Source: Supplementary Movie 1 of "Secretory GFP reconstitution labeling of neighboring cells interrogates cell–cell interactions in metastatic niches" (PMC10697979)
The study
The authors build a genetically encoded split-GFP reporter for studying contacts between cancer cells and neighbouring tissue cells. One cell type secretes the C-terminal GFP fragment (sC-GR); the other displays the N-terminal fragment on its plasma membrane (N-GR). Neither half fluoresces alone; green appears only where the two combine.

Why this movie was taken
It is part of the in vitro characterisation of the reporter. Mouse colon cancer cells MC-38/sC-GR (blue nuclei, H2B-Azurite) are co-cultured with mouse fibroblasts NIH3T3/N-GR (red nuclei, H2B-mCherry), stated ratio 1:1. Green is reconstituted GFP. Single panel, live confocal fluorescence; the methods say images are shown as maximum intensity projections. The printed clock (h:min:s) runs from 0 to about 17 h 25 min over 175 frames, about 6 min per frame (the methods say 10 min). Whether clock zero is exactly when the cells were mixed is not stated. Scale bar 20 µm.

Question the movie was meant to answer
Does GFP signal appear in the co-culture and, if so, when, on which cells and where on them?

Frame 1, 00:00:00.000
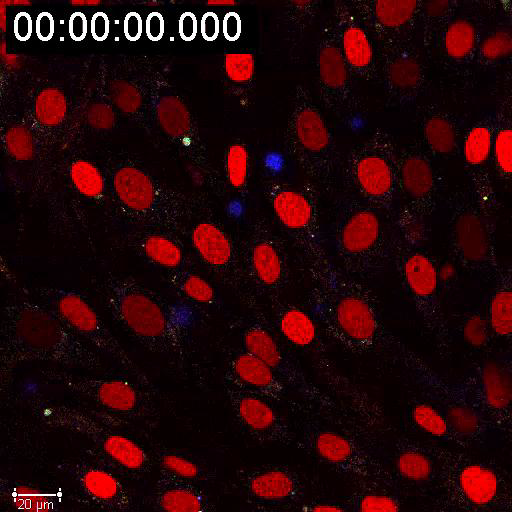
This co-culture tests whether one cell can mark another with a protein it releases. MC-38 colon cancer cells, identified by H2B-Azurite nuclei, secrete the C-terminal GFP fragment. NIH3T3 fibroblasts, identified by H2B-mCherry nuclei, hold the N-terminal fragment on their plasma membrane. If secreted fragment reaches a fibroblast and pairs there, the complete GFP should fluoresce on the fibroblast surface, where it may stay or be internalised. Secretion, diffusion, capture and chromophore maturation all take time; in other split-GFP systems, maturation alone takes tens of minutes to hours. Whether the label stays with touching neighbours or spreads further depends on how far free fragment travels before capture.

At clock zero the fibroblasts have no GFP outlining their surfaces. Their smooth, oval, well-spaced nuclei suggest a spread, healthy, nearly continuous layer, and the varied H2B-mCherry brightness probably reflects uneven expression or nuclear depth. Only a handful of cancer nuclei are visible, small and dim, so fibroblasts far outnumber them here despite the stated 1:1 ratio. The cancer cells may be recently added and still poorly attached, or partly outside the imaged depth. The few compact bright granules appear in several channels, so they are more likely autofluorescent debris or vesicles than reconstituted GFP.

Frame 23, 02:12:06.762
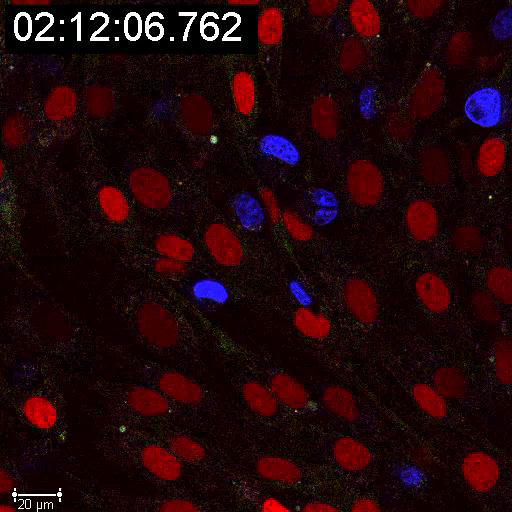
The cancer cells are settling into the fibroblast layer, which supports the earlier guess that they were poorly attached or above the imaged depth. Their H2B-Azurite nuclei grow from small, dim spots into broad, textured ovals, most rapidly after about 1 h, as expected when rounded cells spread and flatten. A focus shift could contribute, but nearby fibroblast nuclei do not enlarge similarly. Instead, several beside the arriving cells narrow or become indented, so the cancer cells are probably wedging among the fibroblasts and pressing on them. One closely paired cancer nucleus could be two daughters or a single lobed nucleus; no mitosis is clear here.

From about 1.5 h, faint GFP-channel signal emerges along thin, elongated strips resembling fibroblast processes, some near the new cancer nuclei. This is probably the first reconstituted GFP on fibroblast membrane, but it remains barely above background. A strip far from any visible cancer nucleus leaves contact dependence unresolved.

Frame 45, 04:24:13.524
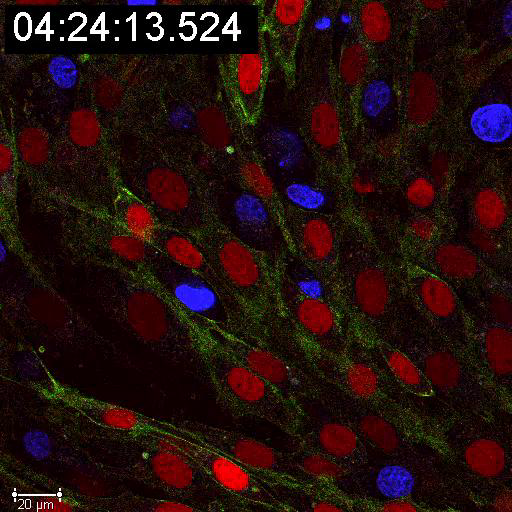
The fibroblasts are now displaying reconstituted GFP, confirming that the faint strips noted earlier were its first appearance. The signal builds gradually from about 2.5 h and follows spindle-shaped bodies, thin edges and tapered tips around H2B-mCherry nuclei, as expected for a membrane-anchored N-terminal fragment. Several cancer nuclei sit in dark gaps between labelled processes, so these secreting cells are not visibly retaining GFP; a general background rise would not spare them. The slow climb probably combines accumulating secreted fragment with chromophore maturation.

Labelling is uneven: some bright fibroblasts have no cancer nucleus immediately beside them. Secreted fragment may diffuse, although unlabelled cancer-cell bodies could still reach them, and fibroblasts probably differ in N-GR expression.

The paired cancer nucleus rounds into one body by about 3.3 h, favouring a folded single nucleus over daughters. Two neighbouring fibroblasts enter mitosis. In one, the chromatin is condensed by 3.5 h and two separate masses are in view by about 4.1 h. The other's large nucleus coarsens at 3.9 h and condenses by 4.0 h, and its chromosomes are still together at 4.4 h.

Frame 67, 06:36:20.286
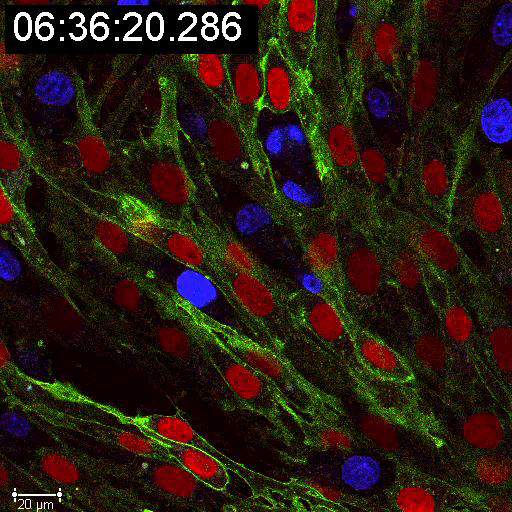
The fibroblasts keep accumulating reconstituted GFP faster than they lose it. Thin continuous rims now trace whole fibroblasts and their processes, including edges away from any cancer nucleus, so either soluble fragment binds all over the surface or the tethered complex spreads along the membrane. One clustered patch beside a fibroblast nucleus could be membrane ruffles or internalised GFP.

The cancer cells remain dark. Above the centre, two close cancer nuclei share a GFP-free area bordered by strongly labelled fibroblast membrane. One was blurred and became compact by 5.5 h, probably by moving into the imaged depth; its two lobes at the end do not establish division. Between 5.5 and 6.2 h, a neighbouring fibroblast nucleus narrows, slides past this pair and becomes oval again, suggesting migration through a tight space. Neighbours are bright, but strong labelling elsewhere still argues against strict contact dependence.

The second mitotic fibroblast noted earlier separates its chromatin by 4.5 h. Another, at the edge of a long, barely labelled territory, condenses its large, dim nucleus by 5.5 h, separates it by 5.8 h and yields two smaller nuclei. The layer therefore proliferates while labelling proceeds, including cells that carry almost no GFP.

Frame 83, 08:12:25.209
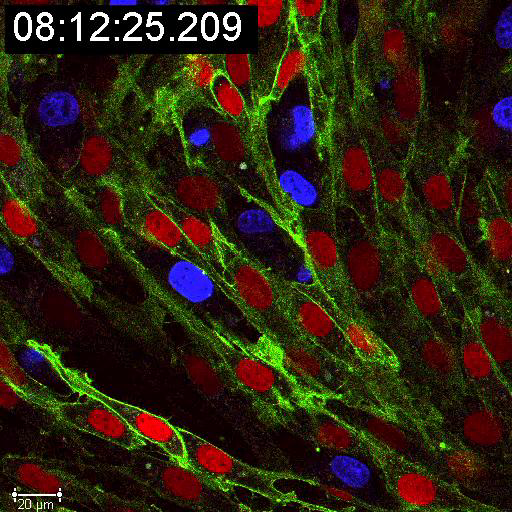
The fibroblasts are now carrying the reconstituted GFP as they crawl and remodel their edges, so local bright spots partly reflect membrane gathered into ruffles and processes, as well as new binding. A labelled process lengthens beside the cancer pair from about 6.9 h, reaching the small cancer nucleus beyond it by 7.4 h and thickening later. To its left, a broad lamella becomes ragged and withdraws into thin strands, probably retraction fibres. The earlier clustered patch disperses by about 7.7 h, favouring ruffled membrane over a stable internalised store.

In the lower layer, two fibroblast nuclei nearly overlap at 7.1 h and then separate, suggesting that the cells slid past each other. Bright processes border a cancer cell ahead of them, so motile fibroblasts can make new contacts after labelling.

The cancer cells still retain no visible GFP. The upper cancer nucleus draws its two lobes into one irregular mass, which argues against a completed division.

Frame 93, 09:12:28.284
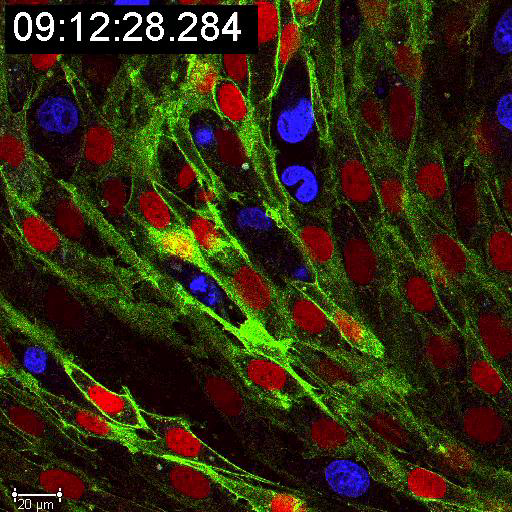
A central cancer cell has entered mitosis while the fibroblasts around it keep their reconstituted GFP. Its H2B-Azurite chromatin becomes coarsely textured by 8.5 h, as in prophase, and then condenses into an irregular mass by 8.7 h. By 9.2 h the mass is uneven and partly split, so this may be early anaphase seen at an angle or poorly aligned chromosomes; two daughters are not yet established. The whole cell body stays GFP-free, so even a dividing secretor shows no surface labelling.

Above it, a fibroblast also divides, probably: its dim nucleus condenses by 8.7 h and two small chromatin masses appear by 9.2 h. In the nearby pair, the lower cancer nucleus folds into a lasting kidney shape, reinforcing that lobing here is not division.

In the lower layer, a labelled fibroblast's nucleus travels about 22 µm toward a cancer cell. Labelled membrane gathers into a dense knot beside the mitotic cell, and GFP also brightens over a blurred H2B-mCherry signal there, probably an overlapping or rounding fibroblast.

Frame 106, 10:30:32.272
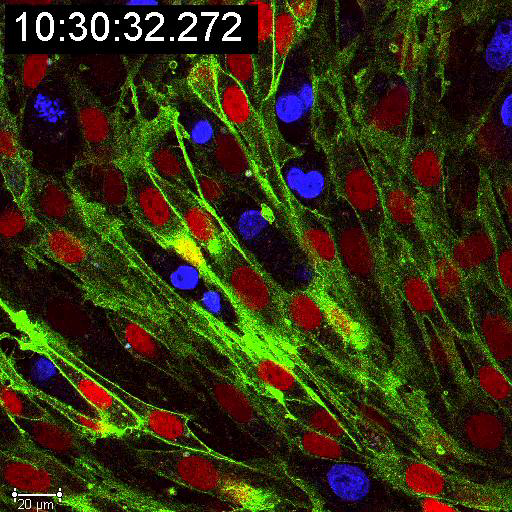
The central cancer cell has completed nuclear division, which settles the earlier doubt about anaphase. Its chromatin separates into two masses by 9.4 h, and these decondense into rounded nuclei of unequal visible size by 10.5 h. A second cancer cell, toward the upper left, then enters mitosis: its chromatin coarsens around 10.1-10.3 h and lies as scattered chromosomes by 10.5 h, consistent with prometaphase. Both secretors stay GFP-free. The fibroblast that probably divided above now has two oval nuclei drawing apart, supporting that reading.

The fibroblasts keep remodelling labelled membrane around cancer cells. In the lower layer, a process beside one thickens from about 9.4 h and gathers into a dense knot by 10.5 h, so crowding or overlap of membrane probably contributes as well as new binding.

From 9.8 h, another fibroblast's nucleus crosses about 55 µm of sparsely labelled territory in 42 min, fast for a fibroblast. Its GFP outline stays faint although its H2B-mCherry nucleus is among the brighter quarter here. If nuclear H2B-mCherry roughly follows N-GR, as in a related design that makes both from one transcript (PMC7468259), limited exposure of a recent arrival is a better guess than low N-GR.

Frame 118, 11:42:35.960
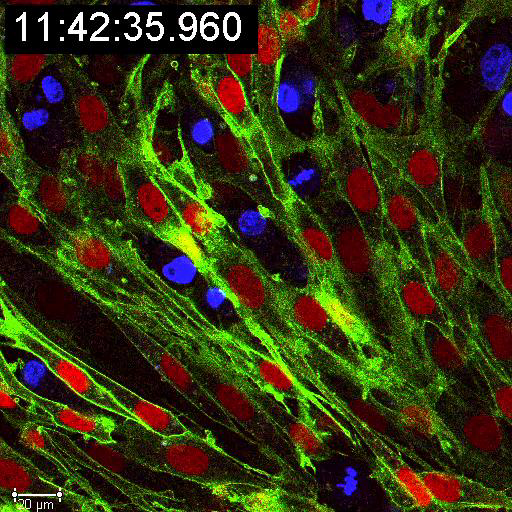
The cancer cells are proliferating while remaining free of surface GFP. The upper-left cell separates its chromosomes by about 10.9 h, and its two daughter masses become compact nuclei by 11.7 h. The kidney-shaped cancer nucleus in the nearby pair condenses by 11.1 h and aligns into one metaphase-like plate by 11.3 h, confirming that its lobes belonged to a single nucleus. The large cancer cell at the lower edge follows, with coarse chromatin at 11.3 h and an uneven plate by 11.7 h. These divisions should add secretors, but fibroblast GFP climbs only at about its earlier pace, with no acceleration yet.

The fibroblasts redistribute their labelled membrane. In the lower layer, the dense knot noted earlier thins by 11.1 h into rims enclosing neighbouring cells, favouring crowded or folded membrane over a stable store. The central bright lamella narrows into strands, probably by retraction. The fast-moving fibroblast slows to roughly 20 µm in 72 min, still with only a faint outline, so its low labelling persists.

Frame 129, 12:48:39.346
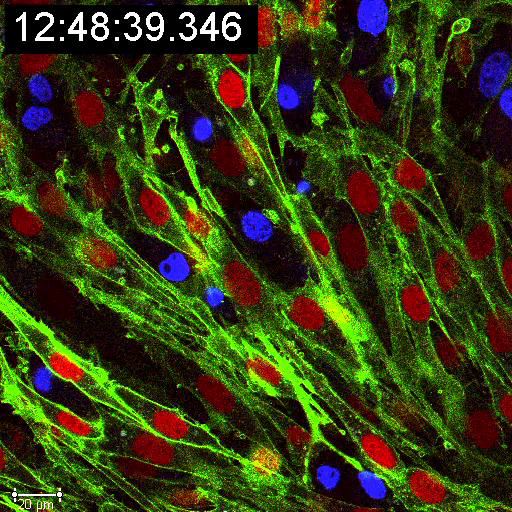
The cancer cells are adding secretors by division, and the new daughters still hold no visible GFP. The lower-edge cell separates its chromosomes by about 12.1 h, and its daughters have smooth nuclei roughly 20 µm apart by 12.8 h. The metaphase cell of the former pair splits by 11.9 h, but its chromatin then largely disappears from view. Only one small nucleus is clear there by 12.6 h, so the daughters probably shifted in depth rather than died. Labelled fibroblast membrane partly fills the dark gap they leave.

The fibroblasts keep rearranging around these cells. A bright process branches toward the lower daughters and borders them by 12.8 h, creating apparent new contacts. In the lower-left layer, a ruffled labelled edge thickens alongside a fibroblast while the adjacent cancer nucleus narrows, probably squeezed. The central patch of dense GFP thins, again favouring gathered membrane. The faintly outlined, fast-moving fibroblast retracts its long process into a rounded edge as its nucleus fades, probably leaving the imaged depth.

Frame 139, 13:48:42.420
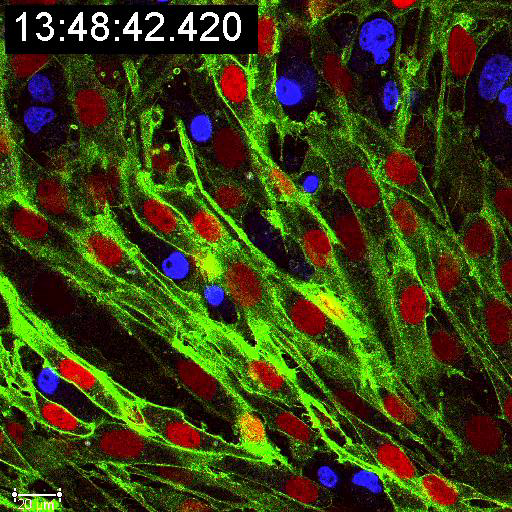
Another central cancer cell has entered mitosis without gaining visible GFP. Its H2B-Azurite chromatin coarsens by 13.0-13.1 h, as in prophase, and forms scattered clumps by 13.3 h. It then shrinks from view by 13.6 h, leaving a GFP-free area with only faint Azurite haze. The cell probably rounded up and carried its chromosomes out of the imaged depth; no daughters are seen, so completion is unproven and death is not excluded. The small nucleus left from the earlier pair dims by 13.3 h, then returns larger and oval, supporting the earlier depth-shift explanation.

Fibroblasts spread labelled membrane within tens of minutes. In the lower-centre layer, a strand beside a fibroblast nucleus broadens into dense sheets by 13.5 h, then narrows into elongated bands, too quickly for new binding alone to explain. The branch touching the lower daughters withdraws, but labelled membrane still borders them above. A blurred, rounded fibroblast nearby extends a bright fan by 13.5 h, probably respreading.

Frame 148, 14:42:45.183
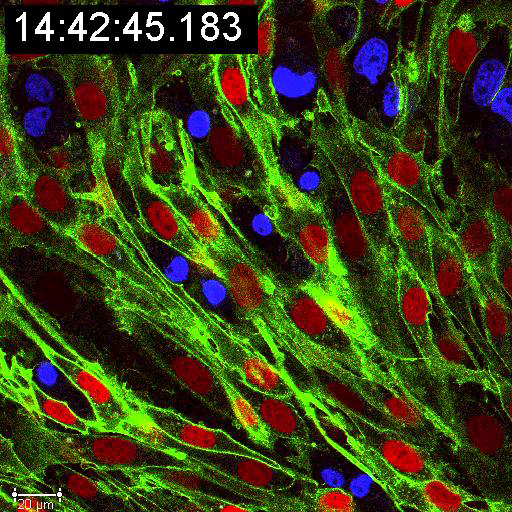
The cancer cell that left view during mitosis has probably survived. Chromatin reappears in the same GFP-free area as an irregular mass at 14.0 h, fades, and returns from 14.4 h as a compact, smooth nucleus. This fits a daughter re-forming its nucleus and settling back into the imaged depth, and weakens the death alternative, but no sister is evident, so division remains unproven. A cancer nucleus near the upper edge bends into a crescent, more likely folding than division.

The fibroblasts keep reshaping labelled membrane. Beside the lower-left cancer cell, thin processes form a mesh by 14.6 h, then a dense patch appears within about 6 min, pointing to ruffling or overlap. In the central layer, a frilled lamella spreads toward the long dark territory as the dense band behind it thins.

That territory, with dim H2B-mCherry nuclei, stays almost unlabelled between bright neighbours. Fragment is evidently available nearby, so low surface N-GR is a better guess than poor exposure.

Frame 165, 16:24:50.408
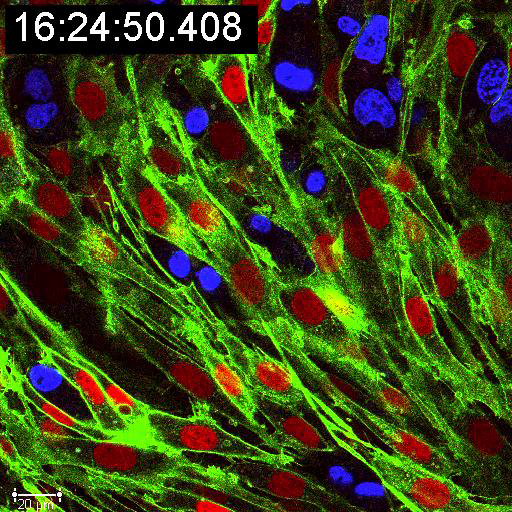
The cancer cells are moving as a group through the GFP-free space near the upper edge, and the labelled fibroblasts border that space rather than fill it. One large H2B-Azurite nucleus advances about 20 µm toward the centre, while another large nucleus and a smaller one follow it into view, so the increase here is at least partly immigration. The crescent-shaped nucleus beside them relaxes to an oval, confirming folding. At the right edge, another's chromatin looks coarser by 16.4 h, possibly early prophase. The lower-left cancer nucleus enlarges steadily across the interval, by more than half in projected area, probably as that cell flattens.

The fibroblasts slide past one another without losing their label. In the lower-centre layer, a labelled one's nucleus moves about 15 µm one way as its neighbour's moves about 12 µm the other. At lower left, an H2B-mCherry nucleus emerges from the hazy overlap beside the dense GFP patch, which becomes a star-shaped hub, again favouring crowded membranes. Overall GFP still climbs by about a tenth, somewhat more slowly than before, so labelling continues to outpace loss; saturation of the brightest membranes hides some of the gain.

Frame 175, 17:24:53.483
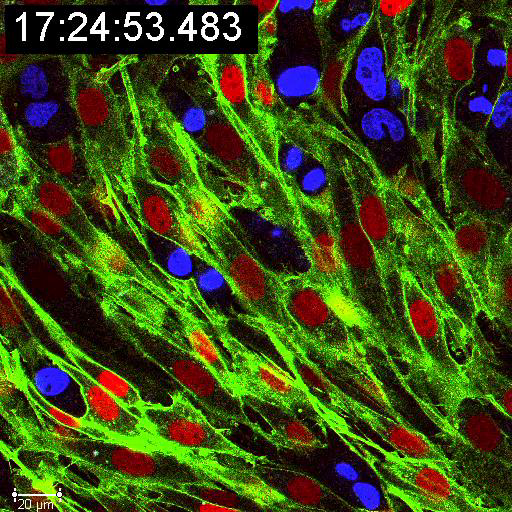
The co-culture ends with secretors still dividing and the fibroblasts alone carrying reconstituted GFP. The right-edge cancer cell was indeed in prophase: its chromosomes form an irregular plate by about 16.9 h and separate by 17.2 h, with a small fragment between the masses, perhaps a lagging chromosome. Above the centre, a second compact nucleus emerges beside a cancer nucleus, probably the missing sister from the earlier division there returning to the imaged depth. The recovered central cancer nucleus nearly leaves view again, so its fate stays open.

A labelled fibroblast's nucleus travels about 18 µm toward a membrane sheet widening along the dark territory, possibly its leading lamella. At lower left, the star-shaped hub draws out into a band as adjacent fibroblast nuclei broaden, supporting gathered membrane.

Across the movie, GFP appeared within hours on fibroblast surfaces, including some far from visible cancer nuclei, so short-range diffusion is likely but untested here.

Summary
The reporter splits GFP between two cell types: MC-38 cancer cells secrete the C-terminal fragment, and NIH3T3 fibroblasts hold the N-terminal fragment on their plasma membrane. At clock zero the fibroblasts show no membrane GFP, and the few visible cancer nuclei are small and dim. By about 2 h those nuclei broaden, probably as the cancer cells settle and spread among the fibroblasts. Faint GFP appears on fibroblast processes from about 1.5 h, climbs from about 2.5 h and outlines whole cells by 6.6 h. It then keeps rising almost steadily to the end without reaching a plateau, gaining about another fifth between 13.8 and 17.4 h although the brightest membranes are saturated. Labelling therefore still outpaces loss at 17.4 h. The initial delay probably combines secretion, capture and chromophore maturation. Labelled fibroblasts crawl, slide past one another and fold their membrane into ruffles and bands, so local brightness reflects more than new binding. Fibroblasts divide from about 3.5 h and cancer cells clearly from about 9 h, yet cancer cell bodies stay GFP-free throughout.

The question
The movie clearly shows that GFP appears, when, and on which cells. It is absent at 0 h, first faint near 1.5 h, unmistakable by 4.4 h and strong by 10.5 h. It lies on fibroblast edges, rims and processes (6.6 h frame), while cancer cells remain dark gaps (13.8 and 17.4 h frames). Internalised GFP is not excluded, because projections overlay membrane on cytoplasm. Contact dependence is not settled here: fibroblast GFP shows no clear dependence on distance from visible cancer nuclei, but most fibroblasts lie within about 50 µm of one, and unseen cell bodies or earlier encounters could contribute. In the paper's companion movie with sparse MC-38 cells (1:50) among AML12 cells, GFP is highest beside cancer cells and stays near background beyond about 75 µm even at 20 h. That favours short-range transfer, which crowding would blur here, but does not separate touch from short diffusion. There is no fibroblast-only control here, so reconstitution is inferred from timing and location.

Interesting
1. Fibroblast GFP follows nuclear H2B-mCherry better than distance from cancer nuclei: the brightest-nucleus quarter carries two to three times the GFP of the dimmest at 10.5 and 17.4 h. A long territory with very dim nuclei stays almost unlabelled beside bright neighbours. In a related design one transcript makes both H2B-mCherry and the N-terminal fragment (PMC7468259), so low N-GR may limit sensitivity (moderate confidence; depth also changes brightness, and one fast-moving bright-nucleus fibroblast stays faint). Staining surface N-GR, or adding purified C-terminal fragment, would separate low receptor from poor exposure.

2. Dense GFP patches form and disperse within minutes to tens of minutes as edges ruffle, fold and overlap. A bright patch therefore need not mark a contact site (fairly high confidence for redistribution, low for mechanism). A separate membrane dye with z-stacks, and photobleaching, would distinguish folding, lateral spread and new binding.

3. Cancer daughters often stay paired in GFP-free pockets bordered by aligned fibroblasts, as at 13.8 and 17.4 h. The layer may confine them, or they may simply adhere to each other (low confidence). Tracking daughters at lower fibroblast density, after inhibiting fibroblast contractility, or after blocking cancer-cell adhesion would test this.

